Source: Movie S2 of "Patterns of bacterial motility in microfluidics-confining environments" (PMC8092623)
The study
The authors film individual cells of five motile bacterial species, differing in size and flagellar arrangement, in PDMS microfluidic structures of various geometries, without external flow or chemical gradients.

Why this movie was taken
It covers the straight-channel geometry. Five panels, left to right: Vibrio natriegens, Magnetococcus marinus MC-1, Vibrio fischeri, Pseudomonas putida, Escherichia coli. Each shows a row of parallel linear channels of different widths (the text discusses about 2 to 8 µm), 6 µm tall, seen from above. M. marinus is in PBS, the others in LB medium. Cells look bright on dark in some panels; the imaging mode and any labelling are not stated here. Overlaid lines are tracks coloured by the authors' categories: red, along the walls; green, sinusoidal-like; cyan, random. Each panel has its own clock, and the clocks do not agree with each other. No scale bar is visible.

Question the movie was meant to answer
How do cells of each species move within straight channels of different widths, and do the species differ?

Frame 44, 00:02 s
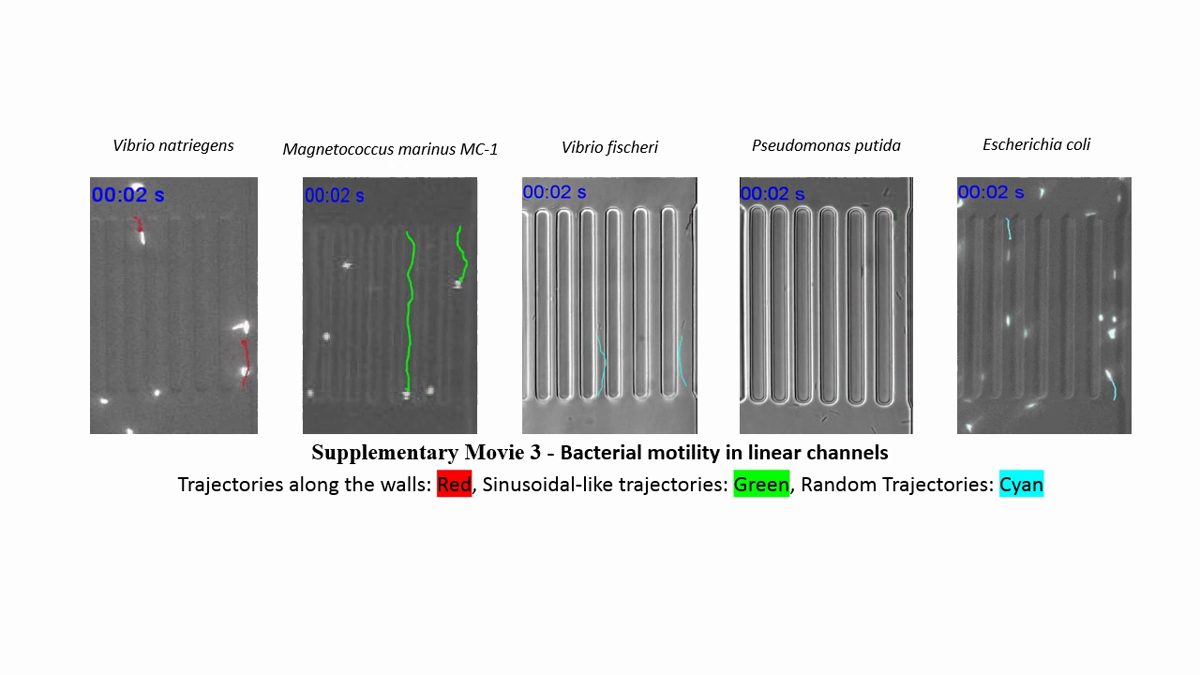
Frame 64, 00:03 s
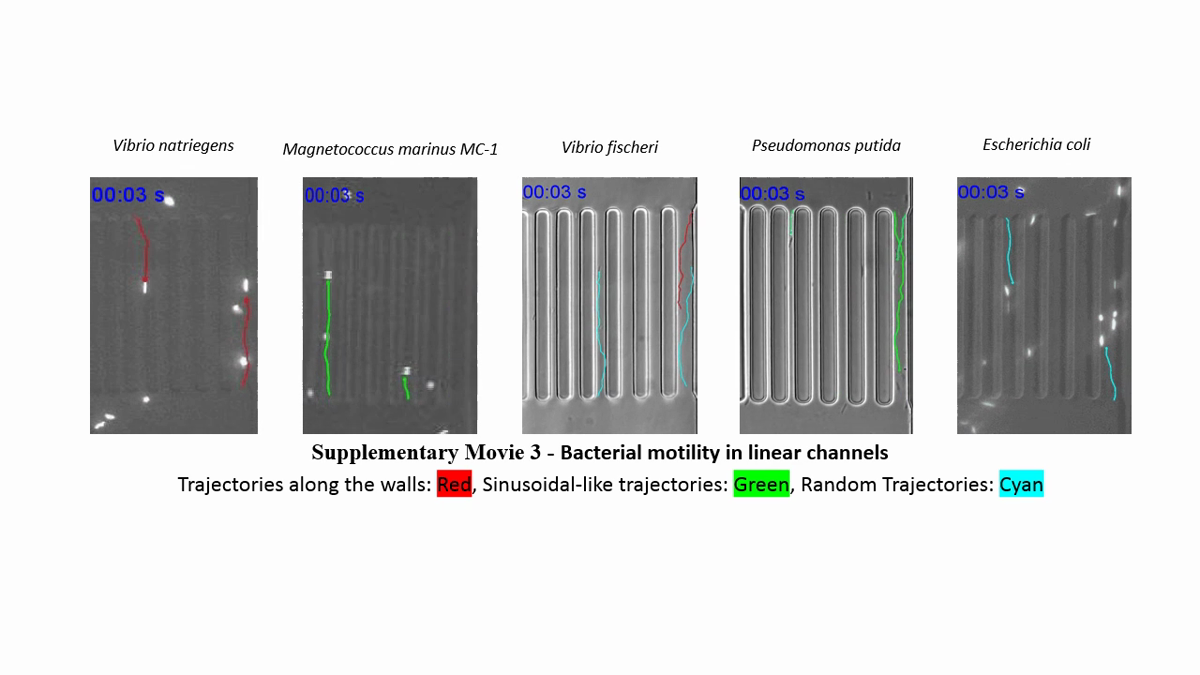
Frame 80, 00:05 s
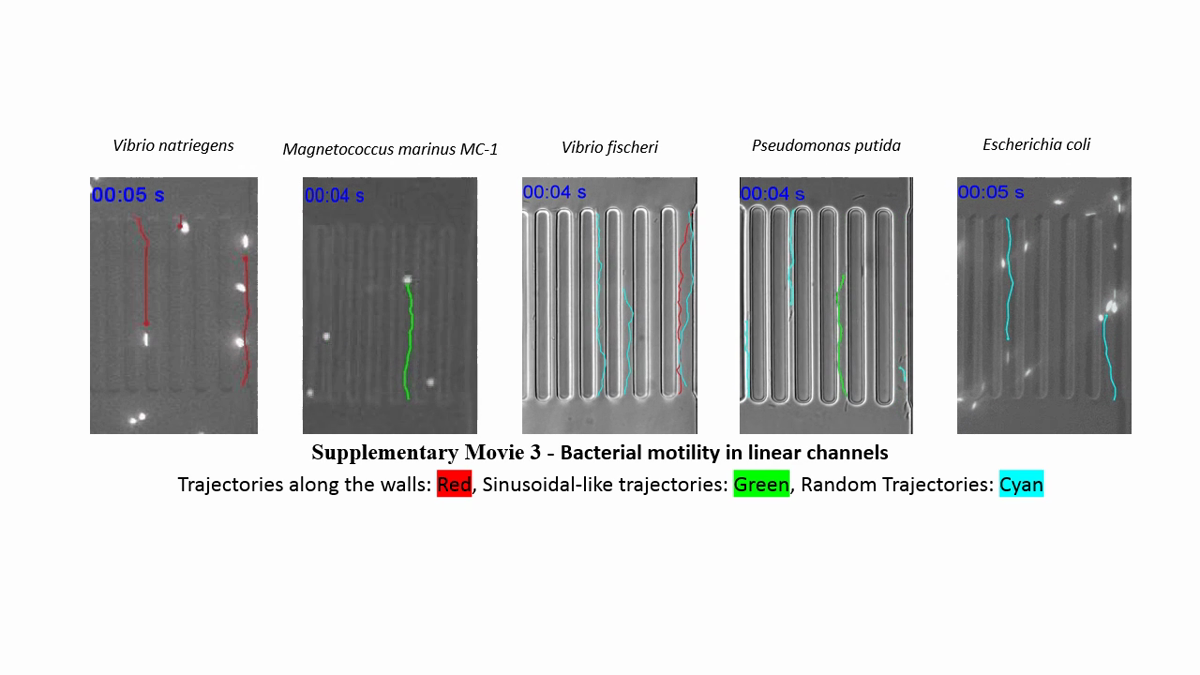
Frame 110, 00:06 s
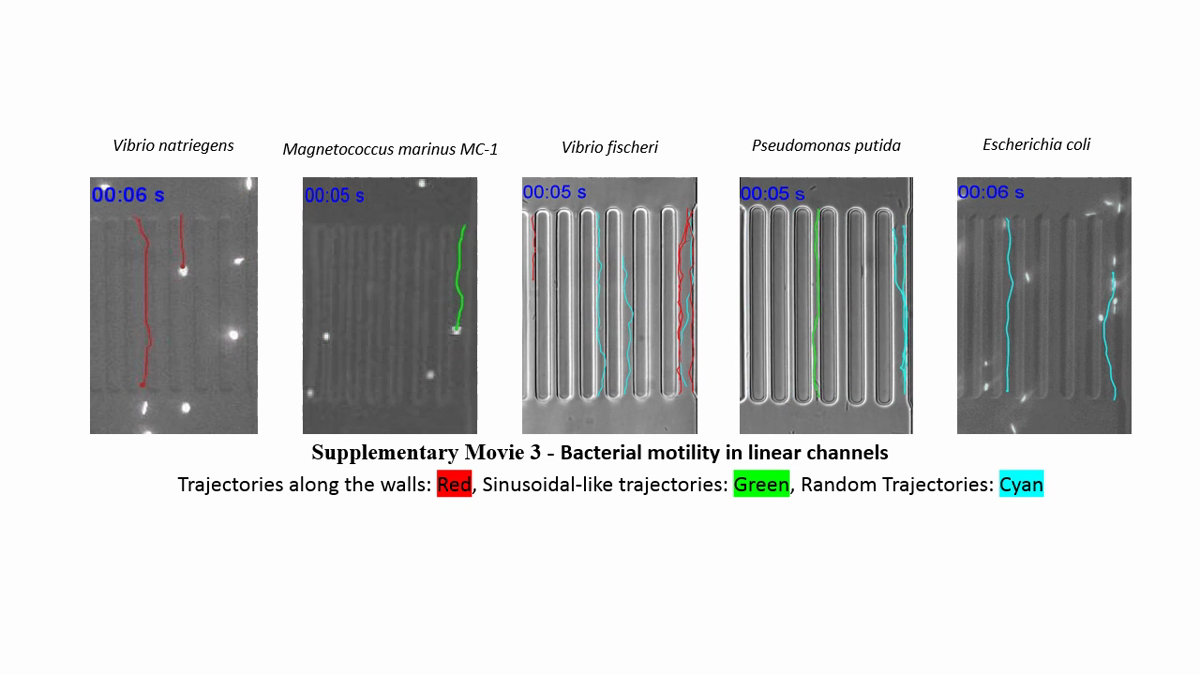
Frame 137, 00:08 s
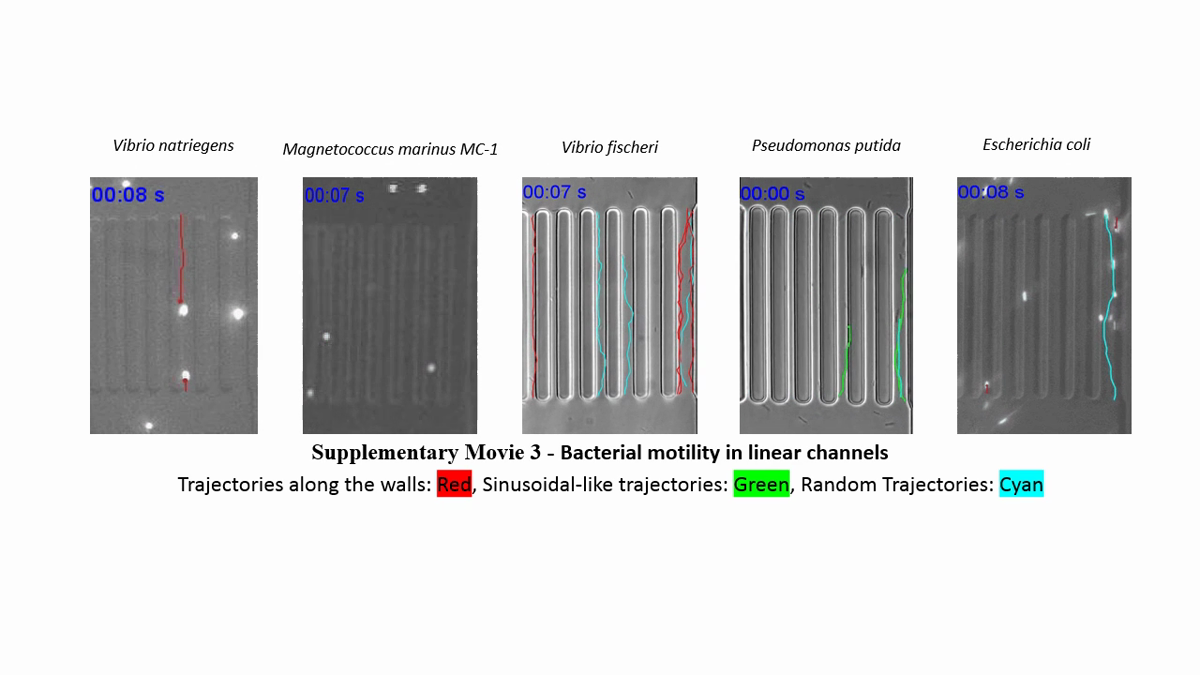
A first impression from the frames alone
Two M. marinus swimmers touch the same slow cell, pause similarly and leave the way they came. Two separate swimmers (about frames 26-44 and 181-204) enter this lane, stay beside the compact cell for about 0.4 s each, and go back out of the same mouth. Another M. marinus cell passes a stationary cell in a different lane without turning (frames 52-65), so meeting a cell does not always cause a turn. A blocked lane, a contact-triggered reorientation or a narrower channel could explain the difference. The similar dwell is intriguing but rests on two events.

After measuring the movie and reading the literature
Two swimmers circle a slow cell, turn back
In one movie, two of two fast round bacteria that met a nearly still cell of their own kind in a wide channel went just beyond it, curved back and left the way they came, while none of 12 complete runs in empty channels turned back; a third swimmer passed a still cell in a narrow channel.

First, what is missing: the lane was never seen empty, no bead control exists, flagella are invisible, and the other three movies hold no usable repeat. Cause and mechanism are therefore untested.

Magnetococcus marinus is a fast, round swimmer with two flagellar bundles. In this panel 12 of 12 complete runs in empty lanes go from end to end, with no U-turn.

One lane differs. A compact, nearly still cell sits in the 7 µm channel and two swimmers meet it, about 8 s apart. Both (2 of 2) pass its right side, reach 4-5 µm beyond it, curve back and leave by the same mouth. I tested the position fits by pasting real swimmer images at known places: errors stay within 1.3 px. A fit-free count shows light beyond the cell only in f30-31 and f184-186. Each swimmer spends 8 frames, about 0.43 s by the panel clock, within 5.6 µm; free swimmers cover 20 px in 2-5 frames. The first reader's observation stands, with the correction that they curve past the cell rather than only pausing beside it.

The lane is the second widest, so narrowness fails as a reason. Plain blockage is unlikely, as both got beyond the cell. Between events the cell moved about 16 µm and the turning point moved with it, which speaks against fixed debris.

The best reading is close-range scattering by the cell and wall, perhaps with the bounce response of the related strain MO-1 at particles. I give it 55%.

Evidence against is real. A third swimmer passed a still cell in a narrow lane with little delay, so occupied lanes give 2 of 3. Fisher p is 0.011 for 2/2 versus 0/12 and 0.029 with the passing included; both are after the fact. The panel clock gives fast-swimmer speeds above the paper's averages, so times in seconds are uncertain.

One further detail: the slow cell was still, shifted about 0.9 µm during the first encounter and began to creep from f44. It is one case and may be coincidence.

The paper plots U-turns by width and explains the 2 µm peak by pinning between walls. Its linear-channel figures S10, S12-S14 and the movie page show no split by occupancy. Turning at obstacles is known in this group, so this is a small new case of a known kind.

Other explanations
1. Spontaneous U-turns that happened beside the cell: about 28%. The paper plots about 8% U-turns at 7 µm (read by eye); two in a row would be about 0.6%, but the case was selected afterwards and lacks its own control.
2. Lane defect or debris: about 10%. Faint blotches lie near the lane; a fixed one does not explain a moving turning point, but wall shape cannot be checked.
3. Plain blockage: about 5%. Both swimmers got 4-5 µm beyond the cell. Something unseen deeper in z is not excluded.
4. Narrower channel: excluded, the lane is second widest by order.
5. Magnetic attraction or turning between cells: about 2%. A rough estimate with an assumed moment gives too little turning; not measured.
6. Tracking or repeated frames: excluded by raw frames, the loop check and the fit test.

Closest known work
Nearest, opened: PMC7175107, review of marine magnetotactic bacteria. The related strain MO-1 bounces or swims backward on meeting particles or obstacles and so gets around them. Same: a coccoid cell with two flagellar bundles turning at an obstacle. Left as new: the obstacle is a living cell of the same kind, in a microchannel, and the swimmer goes beyond it before returning; two events only.
Opened: PMC7010408, MC-1 reorients in under 5 ms and has 3.3 µm bundles, in free swimming. PMC12045620, magnetotactic bacteria among obstacles; names behavioural reversal on meeting an obstacle as a possibility. PMC8092623 (source), U-turns by width, not by occupancy.
Abstract only: PMC10206458, Paramecium at pillars, contact triggers avoidance about 10% of the time; PMC6739365, bacteria scattered by micro-obstacles.

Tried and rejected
Repeated frames as the source of event 2: rejected. Narrow lane: rejected. Plain blockage: not supported. Fit artefact: tested with pasted swimmers and a fit-free count, rejected. Bounces at the leftmost mouth beside another still cell (f48, f157, f285) were not counted: cells also bounce off post ends, and that lane may not be open. The automatic encounter search in other movies gave no clean case. The sm03 overlap search was swamped by the burnt-in clock and frame edge, so only its picture sheet was used. The equal 8-frame dwell was kept as a measurement but not as evidence of a fixed pause.

